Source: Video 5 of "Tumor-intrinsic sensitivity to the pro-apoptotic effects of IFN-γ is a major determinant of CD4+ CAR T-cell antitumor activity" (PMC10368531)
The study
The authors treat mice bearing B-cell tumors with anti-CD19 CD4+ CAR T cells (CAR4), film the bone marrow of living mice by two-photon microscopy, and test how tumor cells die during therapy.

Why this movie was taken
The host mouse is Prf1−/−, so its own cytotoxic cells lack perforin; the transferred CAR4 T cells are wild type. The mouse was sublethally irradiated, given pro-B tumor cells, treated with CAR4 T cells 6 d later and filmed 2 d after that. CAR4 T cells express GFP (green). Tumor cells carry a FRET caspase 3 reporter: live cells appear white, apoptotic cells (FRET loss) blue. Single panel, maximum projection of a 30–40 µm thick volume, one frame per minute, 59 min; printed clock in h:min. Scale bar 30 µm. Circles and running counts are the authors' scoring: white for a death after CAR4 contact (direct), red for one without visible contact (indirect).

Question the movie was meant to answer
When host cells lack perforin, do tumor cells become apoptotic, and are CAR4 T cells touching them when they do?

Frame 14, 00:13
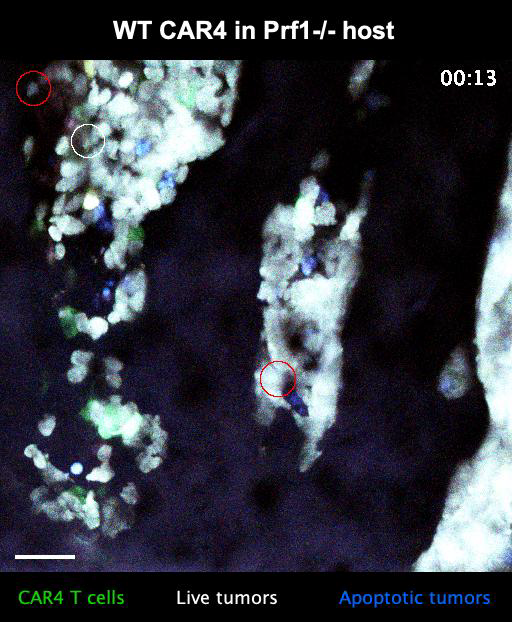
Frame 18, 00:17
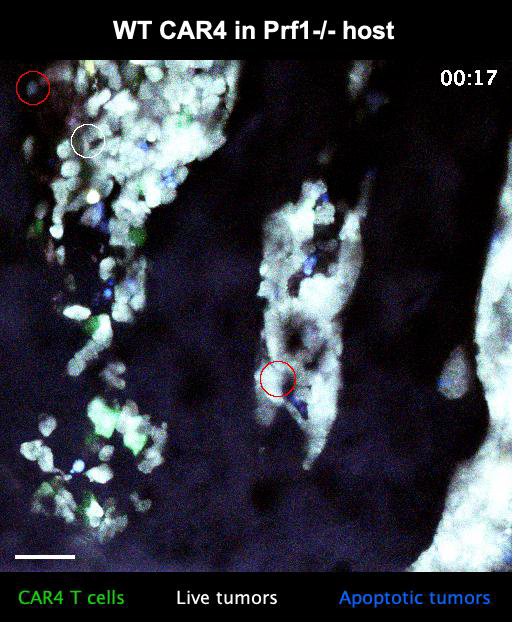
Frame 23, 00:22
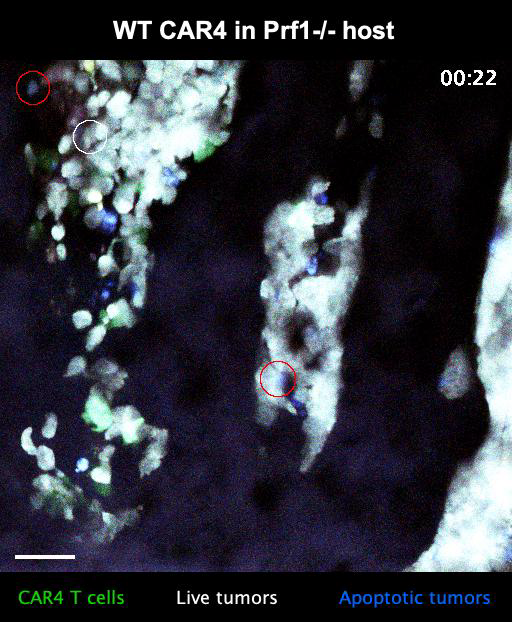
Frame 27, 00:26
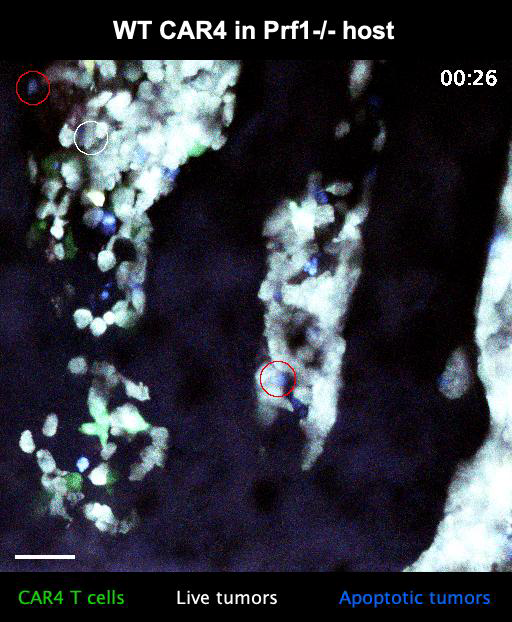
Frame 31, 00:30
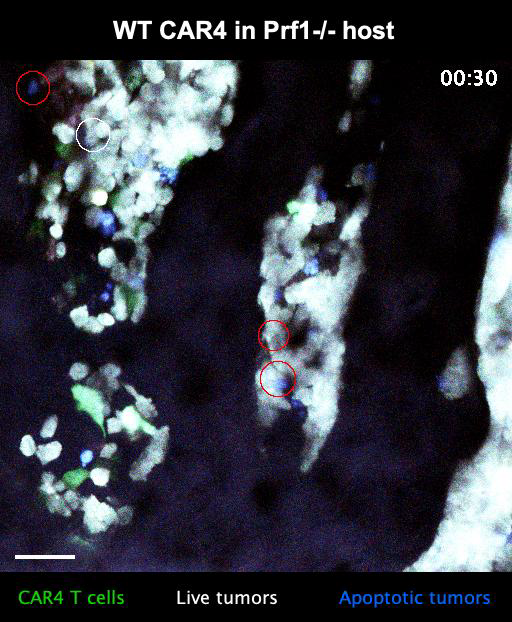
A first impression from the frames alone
Contact-free deaths cluster in a tumor region tens of micrometres from any visible CAR4 cell. Seen: three tumor cells in the lower central cavity become FRET-low one after another (about 00:22, 00:38 and 00:50-00:54), within a few cell diameters of each other and close to an already apoptotic body. Visible CAR4 cells stay mainly in the loose cavity, across a dark gap that is probably bone, or at the top of this cavity. By the scale bar both are roughly 60-90 µm away. Inference: the distance and the grouping suggest either a long-range diffusible signal or local spread from dying neighbours, rather than random background death. A hidden or departed CAR4 cell, or a local stress such as a poorly perfused edge, would also fit. The events are too few to test clustering.

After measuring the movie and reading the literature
Contact-free tumor deaths real, clustering unproven
Three tumor cells in one small marrow cavity switched on a death enzyme with no visible CAR T cell within about 47 micrometres, as the source paper already reports for this therapy in general, while their grouping rests on three hand-picked cells and did not recur in the two other movies where it could be tested.

Cause could not be tested here: there are no z-planes, no record before 00:00 and no CAR4-free or receptor-deficient movie. What can be tested is whether three tumor cells died far from visible CAR4 cells, and whether they were grouped beyond chance.

All three of three lose FRET. Their blue excess rises about three- to four-fold, from frames 21, 37 and 51, with little drift. A small late color change (B/G 0.927 to 0.945) makes weaker late patches unsafe, so I do not count the fourth.

At onset the nearest visible CAR4 cell is 57-84 µm away, and none comes within 47 µm earlier in the movie; the authors' direct event measures 3-4 µm by the same method. But this dense tumor hides T cells: real CAR4 cells pasted there were found in only 40-71% of trials, against 94-99% in the dark gap. Such distances are also uncommon: 1 of 16 indirect events in the other movies is as far. Both facts keep a hidden CAR4 cell open.

Grouping rests on one trio. It is tighter than random tumor pixels in the cavity (17.5 versus 44.5 µm, p = 0.035), but it was chosen for being tight. The whole field gives p = 0.45, and 0 of 2 testable movies show clustering (p = 0.78, 0.79). Closeness to older corpses is ordinary inside this cavity (p = 0.33); whole-field ranks of 0.09, 0.44 and 0.20 lean towards corpses, yet 16 events elsewhere show no such attraction. With so few events a weak local effect cannot be excluded.

Death without contact is the paper's own main result: indirect events fall without CAR4 IFN-γ and persist in Prf1-/- hosts, and receptor-deficient tumor cells are not depleted. STAT1 responds widely. Some indirect deaths remain without IFN-γ, and transwell killing is only partly blocked, so IFN-γ cannot be assigned to these three cells. In culture IFN-γ acts over about 12-24 h; I infer that CAR4 positions during one hour say little about signalling range. The nearest other paper I opened reports bystander killing of tumoroids at 200-250 µm in vitro.

I conclude that the deaths are real and their kind already published; a tumor-wide IFN-γ effect with chance grouping is likeliest (about 0.6), a hidden or departed CAR4 cell next (about 0.2), and spread between neighbours unsupported.

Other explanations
1. Hidden or departed CAR4 cell (about 0.2). For: 29-60% of pasted CAR4 cells were missed over this tumor, and only 1 of 16 events elsewhere is as far from visible CAR4. Against: no green object in the lower cavity in 60 frames; in the paper indirect deaths persist with Prf1-/- CAR4.
2. Spread from dying neighbours (about 0.05). For: tight trio, uncorrected p = 0.035; whole-field corpse ranks 0.09, 0.44, 0.20. Against: p = 0.33 within the cavity, no attraction in 16 other events, clustering 0 of 2.
3. Local stress at the cavity edge (about 0.05). For: all three lie near the left side. Nothing measured.
4. Background or radiation death (about 0.1). For: untreated cultures contain caspase 3-positive dead cells (about 16%). Against: caspase 3 activity reported barely detectable in untreated mice.
5. Drift, bleaching or display artefact for the three onsets: rejected.

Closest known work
PMC10368531 (source; opened): same movie, same contact-free death, IFN-γ mechanism. Left over: distances in micrometres for three cells and negative tests of clustering and corpse proximity, which are measurements, not a new phenomenon.
PMC11967296 (opened), nearest other paper: T-cell bystander killing of separated tumoroids, complete at 200 um, slightly reduced at 250, not significant at 300, involving IFN-γ and TNF-α. Same: death at a distance. Differs: in vitro, bispecific antibody, breast cancer, 5 days. 
PMC7681101 (opening seen only): caspase 3 FRET intravital imaging of CTL killing in liver. PMC5570333 (opening seen only): BiTE bystander killing. Neither opened. Searches for death spreading between neighbours gave nothing close.

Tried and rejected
Automatic search for new blue spots: 14 candidates, several being movement or already bluish cells, so not used for statistics; it does show unscored late patches outside the trio. CAR4-distance rank across 21 events (mean 0.64, KS p = 0.024): indirect events are selected for lacking contact, so circular. Blue tint of the dark lower tissue is haze. Weaknesses of the kept tests: nulls use random tumor pixels, not cells; one fixed corpse threshold was used although tumor color differs between movies (median B-G 0.5 to 23.9); 21 events give little power; a check used the frame where the circle appears, not measured onset.

